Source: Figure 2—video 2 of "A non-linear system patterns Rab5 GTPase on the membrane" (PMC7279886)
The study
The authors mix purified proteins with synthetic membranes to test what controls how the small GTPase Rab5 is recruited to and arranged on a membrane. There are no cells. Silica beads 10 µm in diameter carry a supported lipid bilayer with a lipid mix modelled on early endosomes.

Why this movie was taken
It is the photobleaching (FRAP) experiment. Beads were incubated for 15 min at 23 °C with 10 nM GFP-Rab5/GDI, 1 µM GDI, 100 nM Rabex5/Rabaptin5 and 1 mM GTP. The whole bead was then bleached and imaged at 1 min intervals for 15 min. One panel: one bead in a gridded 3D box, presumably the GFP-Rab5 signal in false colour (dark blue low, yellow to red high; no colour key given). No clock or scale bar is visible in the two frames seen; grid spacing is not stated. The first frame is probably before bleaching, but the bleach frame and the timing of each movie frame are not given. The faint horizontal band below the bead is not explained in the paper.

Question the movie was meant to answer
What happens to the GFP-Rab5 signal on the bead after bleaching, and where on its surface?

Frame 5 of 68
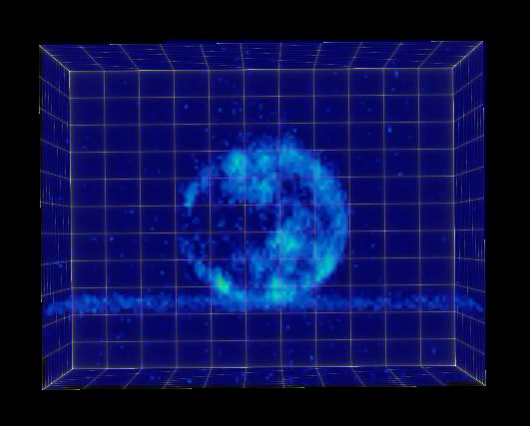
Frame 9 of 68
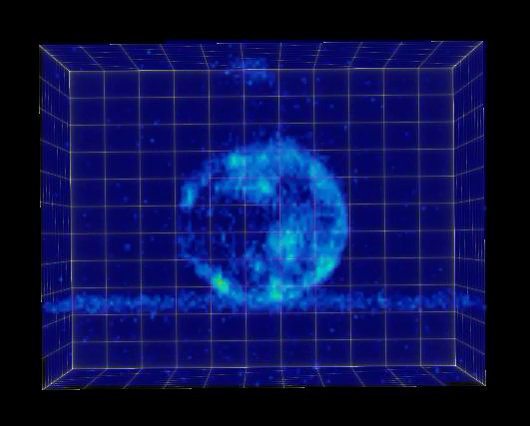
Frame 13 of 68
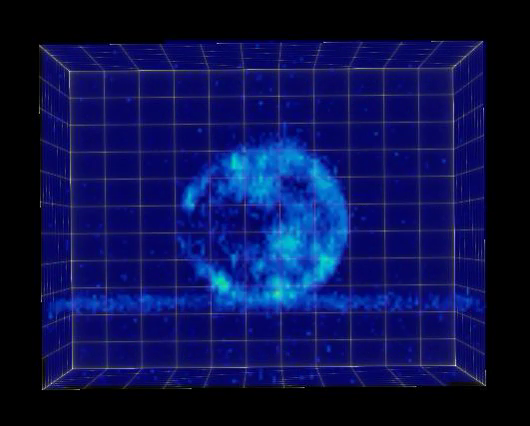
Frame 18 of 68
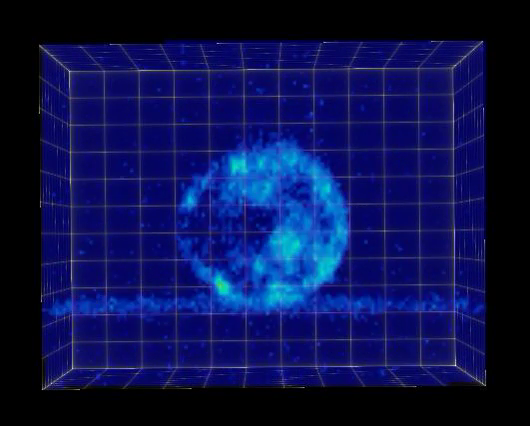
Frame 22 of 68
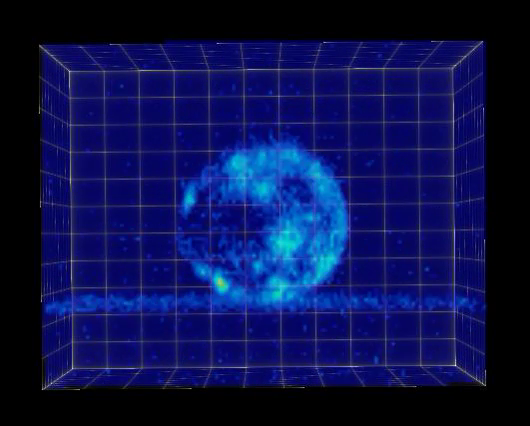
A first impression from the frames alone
The sparse region also regains signal but never nucleates a patch. Seen: this region is nearly dark after the bleach, then gains a faint haze with specks that do not persist (notably frames 43-50 and 56-61), and no domain appears. The earlier notes put its fractional recovery close to that of the patches. Inference: Rab5 probably lands here too but is not locally reinforced, so two recruitment states coexist on one bilayer for the whole movie. With positive feedback, one would ask why the sparse state neither ignites nor empties. Activator depletion by existing patches or a nucleation threshold could explain it. Signal from the far side of the bead showing through the rendering is a real alternative.

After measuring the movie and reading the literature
Sparse bead membrane also regains Rab5 after bleaching
On the one bleached bead shown, the dim area between bright Rab5 patches slowly regains a faint signal without forming a new patch, which fits ordinary exchange of Rab5 with solution in a pattern set before bleaching.

Three tests this claim needs cannot be run from the movie: separating the near wall of the bead from the far wall, checking that the membrane is continuous there, and repeating it on a second bleached bead. Everything below is one bead of one.

What is seen. The file holds 16 distinct images, each repeated about four times. In the sparse area left of the central patch, signal falls from 140 to 30 display units at the bleach and climbs to 66-83 over the last four images, against a flat background. Of 20 tiles there, 17 rise by more than two standard errors and none falls; beside the bead 2 of 48 rise. The gain does not weaken with distance from the patches and almost vanishes just beyond the lateral rim, so it is not mainly their glow. The edge-on left limb also rises, in 6 of 8 sectors above two standard errors, so the far face alone does not explain it. No patch appears at any of 15 times; the same measure finds the small left spot at every time.

What does not hold. 'Facing the viewer' is unsafe: in the companion movie the view from behind mirrors the view from in front, so walls are superposed, and I infer the same here. The area was not empty before the bleach; it held specks brighter than any later ones. Whether specks come and go is unsettled: two of five early sites recur, three do not. Another dim area at lower right shows no clear rise (0.54 +/- 0.67). Similar fractional recovery is only rough, because the colour scale is unknown and clipped.

What is inferred. Rab5 probably exchanges with solution here as in the patches. Bleaching removes light, not protein, and domains were nucleated in the first minute, so no new patch is expected. The movie therefore does not test a nucleation threshold, activator depletion or a second stable state.

In the paper. Figure 2H already plots outside-domain signal rising during formation, Figure 2I plots bleaching recovery inside domains only, Figure 4A shows Rabaptin5 outside domains, and the activator titration in Figure 3 brightens most of the surface at 500 nM. The Discussion offers depletion, saturation and exchange, citing the coexistence theory in PMC5916526. What is left is an outside-domain bleaching curve, seen here in one bead: a small and expected addition.

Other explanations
1. Far-wall signal explains the interior haze (about 25%). For: see-through rendering (companion movie; inferred for this one). Against: edge-on left limb rises, 6 of 8 sectors above 2 SE. Near wall alone untested.

2. Optical bleed from recovering patches (about 10% as main cause). Against: no fall with distance; near-zero gain beyond the lateral rim. For: vertical blur is larger, gains of 6, 7, 2, 4, 4 du above the rim, still well below about 40 du inside.

3. Lateral diffusion of unbleached or newly landed Rab5 from patches (about 10%). Against: no distance gradient. Not excluded if diffusion is fast relative to 1 min.

4. Gain, drift or display artefact (under 5% for the existence of the rise): 46 of 48 off-bead tiles show no rise. Display scaling can and probably does distort the fractions.

5. Sparse area as a second stable state held by depletion or a threshold (about 20%). Untested by this movie. The paper's titration (Fig 3A-D) shows more of the surface bright at 500 nM Rabex5/Rabaptin5, which fits limited activator but equally a graded response.

6. Thin or missing bilayer there (about 10% for thin). No DiD image for this bead. Signal in the area before and after bleaching argues against wholly bare silica.

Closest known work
PMC7279886 (source, opened, nearest). Same: outside-domain Rab5 present and rising with time, exchange after bleaching, depletion/saturation proposed, activator titration. Left as new: only that the outside-domain area also regains signal after bleaching, on 1 bead, uncalibrated.

PMC5916526, Chiou et al. 2018 (opened in passages). Same: peaks near saturation or limited by local depletion coexist, with low areas between. Differs: theory of Rho GTPases; no bleaching.

PMC8116050 (abstract only): saturation idea tested in yeast.
PMC2821916 (abstract only): delayed Rabex5/Rabaptin5 feedback in cells.
PMC12048676 (abstract only): Rho reconstitution with GDI and GEF.

A planar-bilayer study of collective Rab5 switching recalled from memory did not come up: a lead only.

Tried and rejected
Texture correlation as proof of fixed specks: rejected, because the static grid gives 0.85-0.90 off the bead, and the sparse correlation falls from 0.44 at lag 1 to 0.16 at lag 12. Speck recurrence: only 2 of 5 sites, p = 0.03 overall, not relied on. Registration with a +/-8 px search hit its limit, redone at +/-14 px. Comparing turnover rates: rejected, since bleached/pre ratios differ and an assumed power of 1-2 moves the fractions. Two humps in the late brightness histogram: not taken as two states, since the dim hump sums two walls and blur, and the pre-bleach histogram is not clearly two-humped. Near/far separation: impossible from a fixed view.

